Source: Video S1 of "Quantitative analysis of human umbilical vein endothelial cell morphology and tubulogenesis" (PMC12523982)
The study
The authors test ptychography, a label-free quantitative phase imaging method, as a way to measure the shape and behaviour of primary human umbilical vein endothelial cells (HUVECs) over time in multiwell plates, both on uncoated plastic and on a basement membrane gel.

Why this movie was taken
It belongs to the experiments on gel. HUVECs were seeded on polymerised Geltrex (reduced growth factor basement membrane matrix) in a 96-well plate, most likely in M200 medium with 2.2% large vessel endothelial supplement at 2 × 10^4 cells per well; the file itself does not state the condition. Plates settled for about 20 min, then were imaged at 37°C, 5% CO2 with a 10× objective. Single panel, no dye or fluorescent marker: grey level shows phase shift, which depends on optical thickness and dry mass, brighter meaning more. One frame per hour, 13 frames, printed clock 00:00 to 12:00 (read as h:min). Scale bar 200 µm.

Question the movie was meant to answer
How do the arrangement and shape of HUVECs on this matrix change over time, if at all, and can label-free phase imaging follow this without artefacts from the gel?

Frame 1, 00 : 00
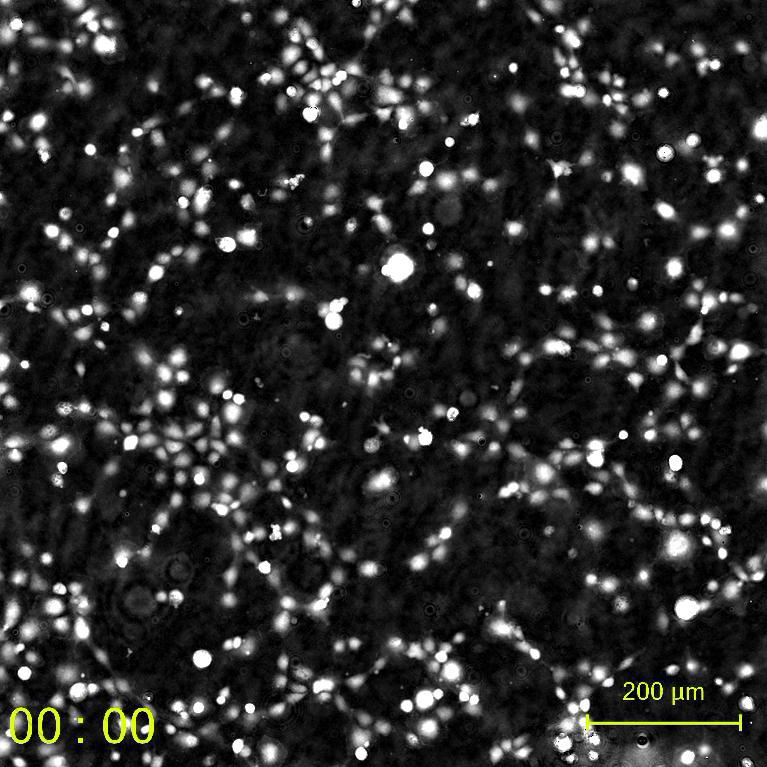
Human umbilical vein endothelial cells, which in life line a vessel as a flat sheet, have been seeded here on a soft basement membrane gel rich in laminin and collagen IV. In other work on such gels, endothelial cells bind the matrix through integrins, pull on it with actomyosin, and extend processes toward neighbours. Traction and cell-cell adhesion then draw them into cords enclosing cell-free spaces, within hours and largely without division. The experiment asks whether that remodelling occurs here, how long it lasts, and whether phase signal alone can follow it.

At clock zero the cells are at an early stage of attachment and assembly. Most are compact and bright, so their mass is still piled into a thick, barely spread body. Yet they are not scattered at random: many already sit in short chains and loose clusters around empty gel, and a few spindle-shaped cells reach neighbours through thin, faint processes. Assembly has therefore probably begun during settling, although uneven seeding could also produce some clusters. Within the densest cluster, some cells have become angular where they crowd together, suggesting contact. The largest, brightest round bodies are probably cell clumps or unattached cells, and some speckled ones may be dying; one frame cannot settle this.

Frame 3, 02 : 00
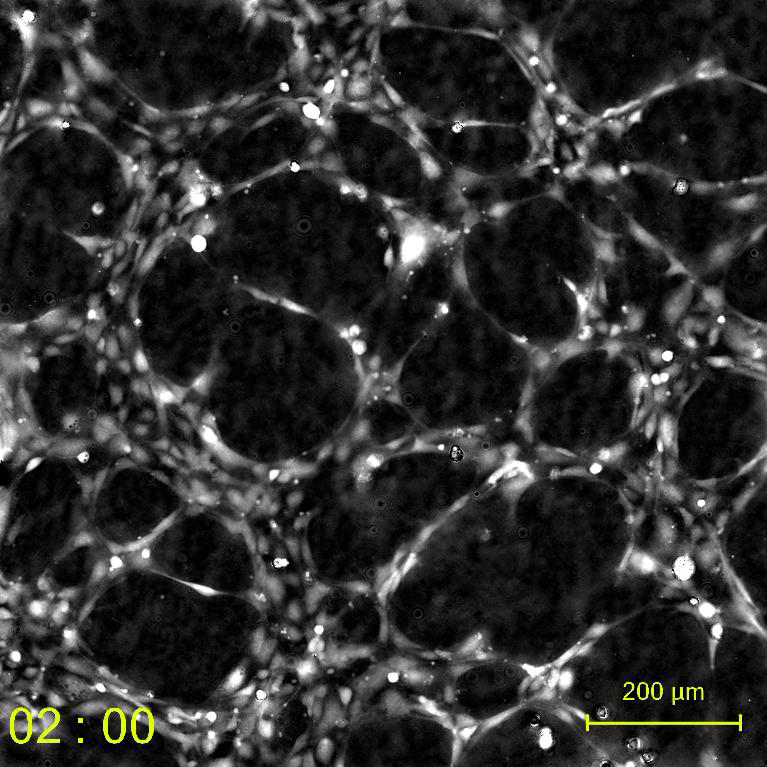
The endothelial cells have assembled into a connected network, mostly within the first hour. By clock 01:00 they have flattened and elongated, lowering the phase signal of each body as its mass spreads, and have aligned into cords around cell-free gel. Such speed favours migration and shape change over proliferation. The early dense clusters appear to have become broad, many-celled cords, while sparser regions are spanned by thin strands, some apparently one cell wide.

The second hour is slower and mainly refines this layout. Many gaps gain smooth, arc-shaped borders, as expected if contractile cords pull between adhesive junctions, although tension is not measured here. Links are still being exchanged: a short chain beside the largest lower gap extends to the junction above it and closes a long cord, while another strand loses its visible attachment at one end and now stops in open gel. The large central clump now sits at a junction with cells extending from it, supporting a living aggregate; other round, speckled bodies remain unspread.

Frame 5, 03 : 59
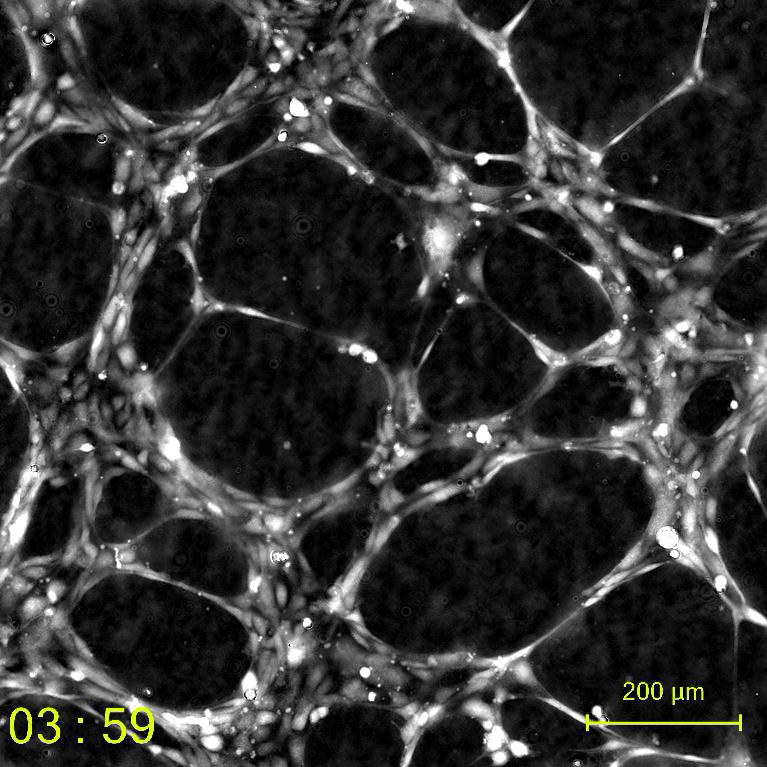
The endothelial network is now coarsening: its cells draw together into fewer, denser cords while the larger meshes widen and several small ones shrink or close. The left-hand cord narrows and brightens as its cells pack lengthwise, and the largest lower mesh expands as its upper cord shifts into contact with a neighbouring one. Contraction and migration along cords probably drive this, since little new mass is needed.

Links remain exchangeable. The strand that had lost one attachment appears isolated in the gel by 02:59, but an hour later it belongs to a three-way junction bridging the central space, with arms to the cord on one side and the round cells on the other. A process rising from the lower cord at 02:59 probably helped capture it. Elsewhere, a thick bridge in the lower-left meshes thins to a faint arc.

The central aggregate dims and loses its compact shape, consistent with its cells spreading or moving into adjoining strands.

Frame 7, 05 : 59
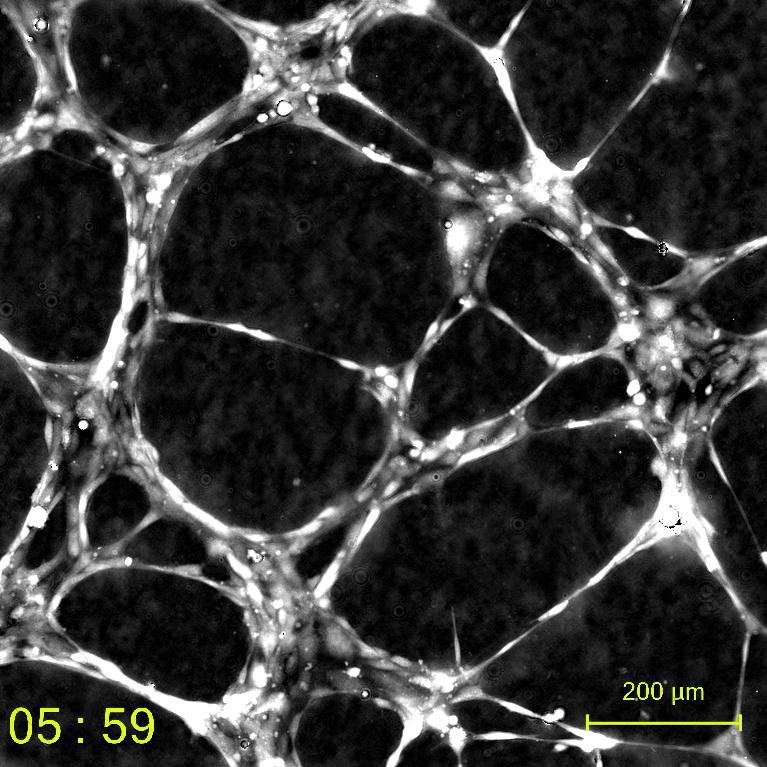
The endothelial network is compacting: cells gather lengthwise into narrower, thicker cords and bulky junctions, while several small meshes disappear. By 04:59, neighbouring cords have merged across the slender gap below the network's centre. The left arm of the central bridge is also zipping into the left-hand cord, leaving only a slit. A small mesh beside the right-hand junction shrinks by 04:59, and by 05:59 cells have divided it into two dark remnants. Several junctions brighten sharply, consistent with piled-up mass. Dark speckles in the thickest bodies are probably phase-reconstruction errors, so absolute mass there is unreliable.

Actomyosin traction combined with cell-cell adhesion probably drives this merging; in other work on similar gels, endothelial cells deform the matrix as the network forms (PMC6327038). The straightened central bridge suggests tension without measuring it. The thinned lower-left arc survives and thickens, so its link was being remodelled rather than lost. By 05:59, a fine process with a thickened base reaches about 50 µm from the lower cord into open gel. A faint spike hangs from the central cord across the gap, so the process may be exploratory or may follow a filament too thin to see. The central aggregate brightens again, so its earlier dimming did not mean complete dispersal.

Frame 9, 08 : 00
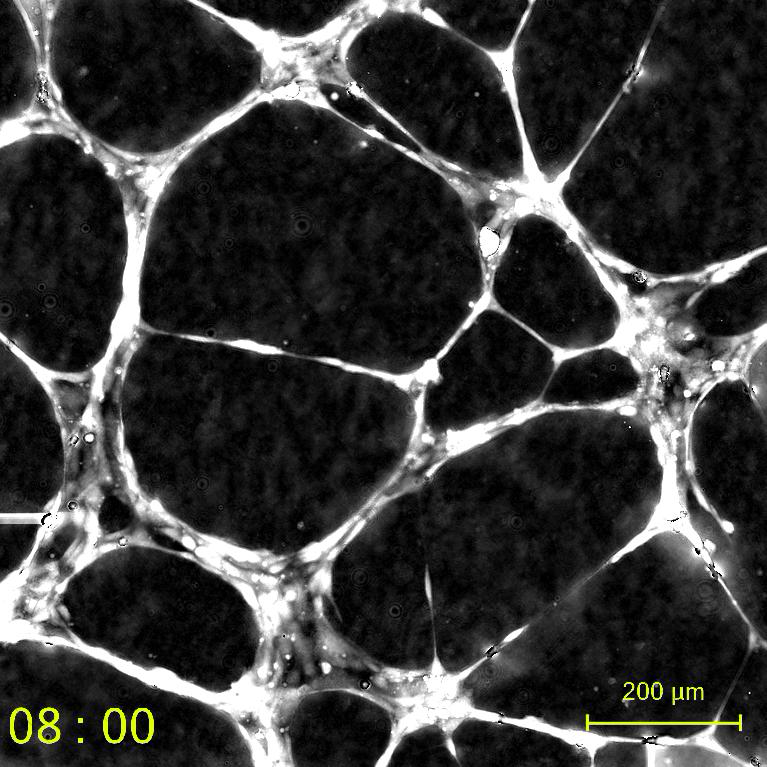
The endothelial network keeps condensing while cells redistribute along its thinnest links. By 07:00 the slit in the left-hand cord has zipped shut, the narrow gap beside the lower junction has closed, and paired strands to that junction's right have merged. In the lower-left, the arc draws against the neighbouring cord, leaving only small remnants of the meshes between them. Cords brighten as they narrow, consistent with cells stacking; the streak beside one thick body is a reconstruction error.

The long diagonal strand, bright along almost its whole length at 07:00, has by 08:00 a stretch of about 50 µm barely brighter than the gel. A spindle-shaped cell has moved toward its lower end while the upper cell body has drawn back, so the link has probably been stripped of cell mass; whether it is broken cannot be told. Near the right-hand cord, a strand tipped by a rounded cell shortens back toward the network.

The fine process continues by 07:00 as a faint thread across the open gel to the central cord, meeting it where the faint spike hung. Its spindle-shaped swelling lies about 35 µm from the lower cord at 07:00 and about 100 µm at 08:00. This suggests a cell migrating along a filament, newly extended or already there. The central aggregate rounds up, arguing against progressive dispersal.

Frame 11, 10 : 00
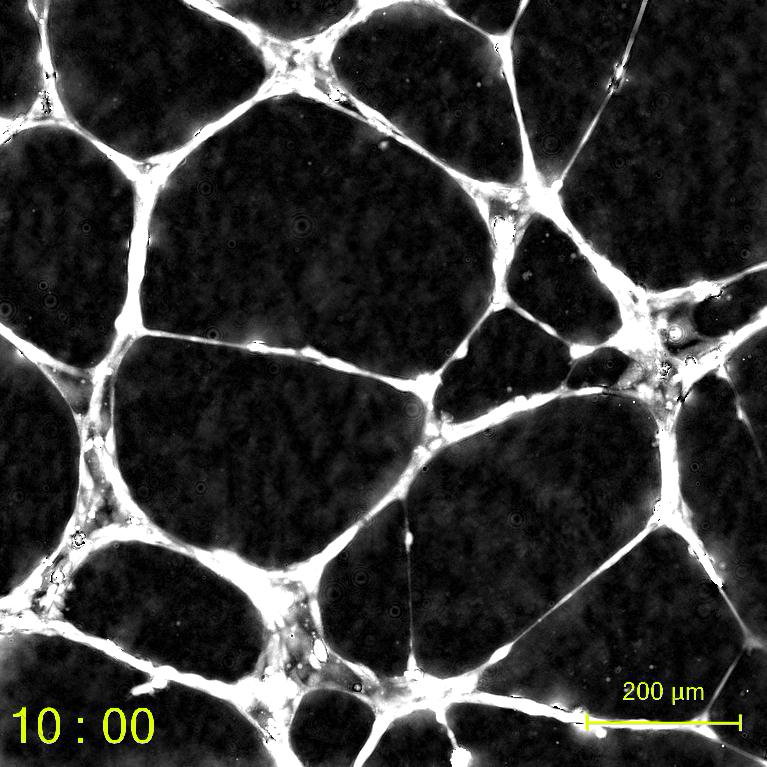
The endothelial network is still compacting, but its thin links are being reinforced as well as lost. By 09:00 the last small lower-left meshes have closed, and by 10:00 the slit between the paired upper strands has almost zipped shut, leaving narrower, brighter cords. Continued contraction and cell-cell adhesion probably drive this.

The diagonal strand still has a faint stretch of about 45 µm at 09:00, but by 10:00 it is bright along its length, probably as cells at both ends extend or migrate along it. Its depleted middle was therefore restored rather than lost. The fine bridge is also strengthening: its thread brightens, and its swelling moves to about 160 µm from the lower cord by 10:00, close to the central cord. That is about 30 µm per hour over these two hours, near the 23 µm per hour average reported for HUVECs on fibronectin (PMC6779758), so a migrating cell is plausible. The central cord is drawn into a small cone at the attachment, suggesting tension. Meanwhile, branches below the lower-right cord shorten to a stub, so pruning is real elsewhere.

The central aggregate lengthens along its cord by 10:00, suggesting incorporation. A blunt side projection grows from the lower-left cord, either exploratory or a retracted link.

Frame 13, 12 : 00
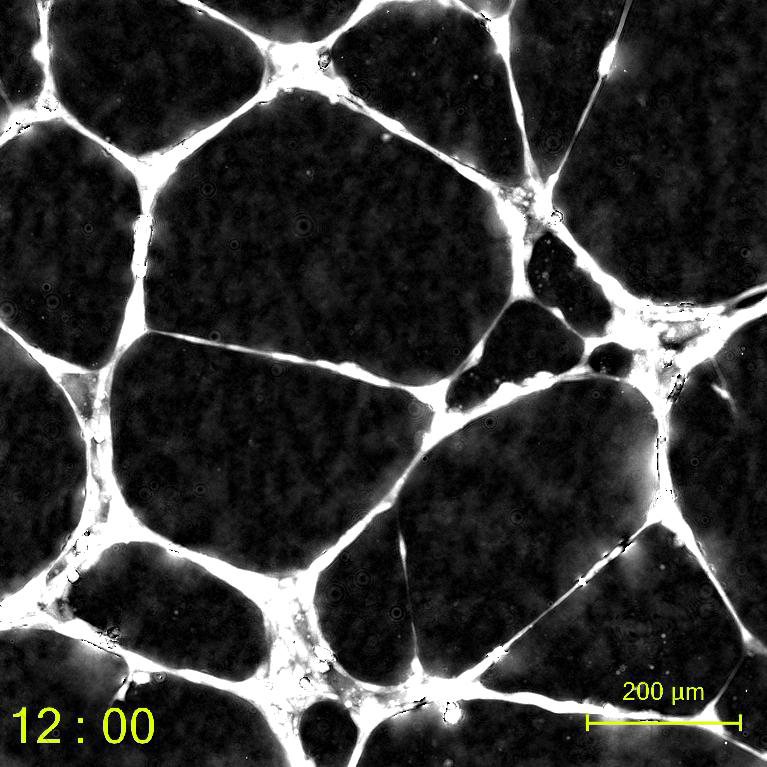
The endothelial network is still consolidating at 12 h, but net coarsening has slowed: total cord length stays near 6.5 mm in this field and the large meshes persist, while neighbouring junctions pull together. The two junctions joined by a short link at the right end of the central bridge merge into one. Beside the right-hand junction, the small meshes shrink, and the two outgoing cords zip together until only a slit remains. Shared contraction and adhesion probably favour these mergers.

By 11:00 the central aggregate has lost its separate outline within its cord. This fits incorporation, although the display is saturated there and the aggregate's fate remains uncertain. The diagonal strand gains beaded swellings, probably cells moving in. The fine bridge survives; its swelling stops advancing about 150 µm from the lower cord and is drawn out. Unsupported branches keep withdrawing: the round-tipped one below the lower cord shortens to a knob, and the free strand below the right-hand cord also shortens.

Rapid assembly has thus given way to slow coarsening, without collapse. Phase imaging tracks this arrangement, but halos and dark streaks around thick cords prevent reliable mass estimates.

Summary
HUVECs on this soft basement membrane gel reorganise from separate cells into a multicellular network. At 00:00 most are compact and barely spread, though chains and clusters already exist. By 01:00 they have flattened, elongated and aligned into cords around cell-free gel. Until about 04:00 cell cover keeps rising while links are lost, captured and rerouted. From 04:00 to 10:00 the network coarsens: cells gather lengthwise, neighbouring cords zip together, small meshes close, and many cords become narrower and optically thicker. Total cord length falls by about 40% and the gel area covered by about a third. One fine process, seen at 05:59, spans open gel as a faint thread by 07:00. From 10:00 to 12:00 net coarsening slows, and the large meshes persist without collapse.

In other work, endothelial cells deform and recruit basement membrane gel as they form networks, and on synthetic fibres actomyosin contractility was required (PMC6327038). Traction with cell-cell adhesion probably applies here, given the speed, arc-shaped mesh borders and straightened strands, but force was not measured. Migration and shape change probably dominate, although some division cannot be excluded. The frames do not show whether cords contain lumens.

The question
The movie clearly answers how arrangement changes: separate cells and loose clusters (00:00) form a network (01:00–02:00), which coarsens into fewer, denser cords (03:59–10:00) and persists at 12:00. It answers shape only partly. Compact cells become elongated, and many remain distinguishable at 03:59, but cell outlines are largely lost inside cords by 10:00.

Label-free imaging follows network layout well, because the gel gives only a faint mottled background that stays steady throughout. It is not artefact-free: dark speckles appear in the thickest bodies by 05:59, a streak at 07:00–08:00, and halos and growing display saturation around thick cords later. These seem tied to cell thickness rather than gel, but no gel-only or uncoated control is shown. This is one field and one run.

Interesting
First, a fine process leaves the lower cord (05:59) and a faint thread reaches the central cord by 07:00; a swelling then travels most of the way across by 10:00, at roughly 35 µm per hour on average, and stops. A faint spike already hung from the central cord at 04:59, so a cell may be following a pre-existing filament rather than pioneering a link. The span and the movement are clear; the swelling's identity and the thread's origin are uncertain. Nuclear and membrane labels at minute intervals would test this.

Second, the diagonal strand, held at both ends, loses mass along its middle at 08:00–09:00, then thickens and gains swellings, whereas several free-ended branches shorten. Tension may stabilise links or recruit cells, or cells may simply shuttle along the strand. Confidence is moderate for the pattern, with few examples, and low for the cause. Laser-cutting one end of intact strands, with traction microscopy, would test it.

Third, several small meshes close while large ones persist, and thin webs remain in some narrow corners between cords (10:00–12:00). Adhesion and contraction may close gaps by zipping, somewhat as in a coarsening foam. The closures are clear; the mechanism is a guess. Mesh tracking across wells, with VE-cadherin blockade or myosin inhibition after assembly, would separate the two contributions.

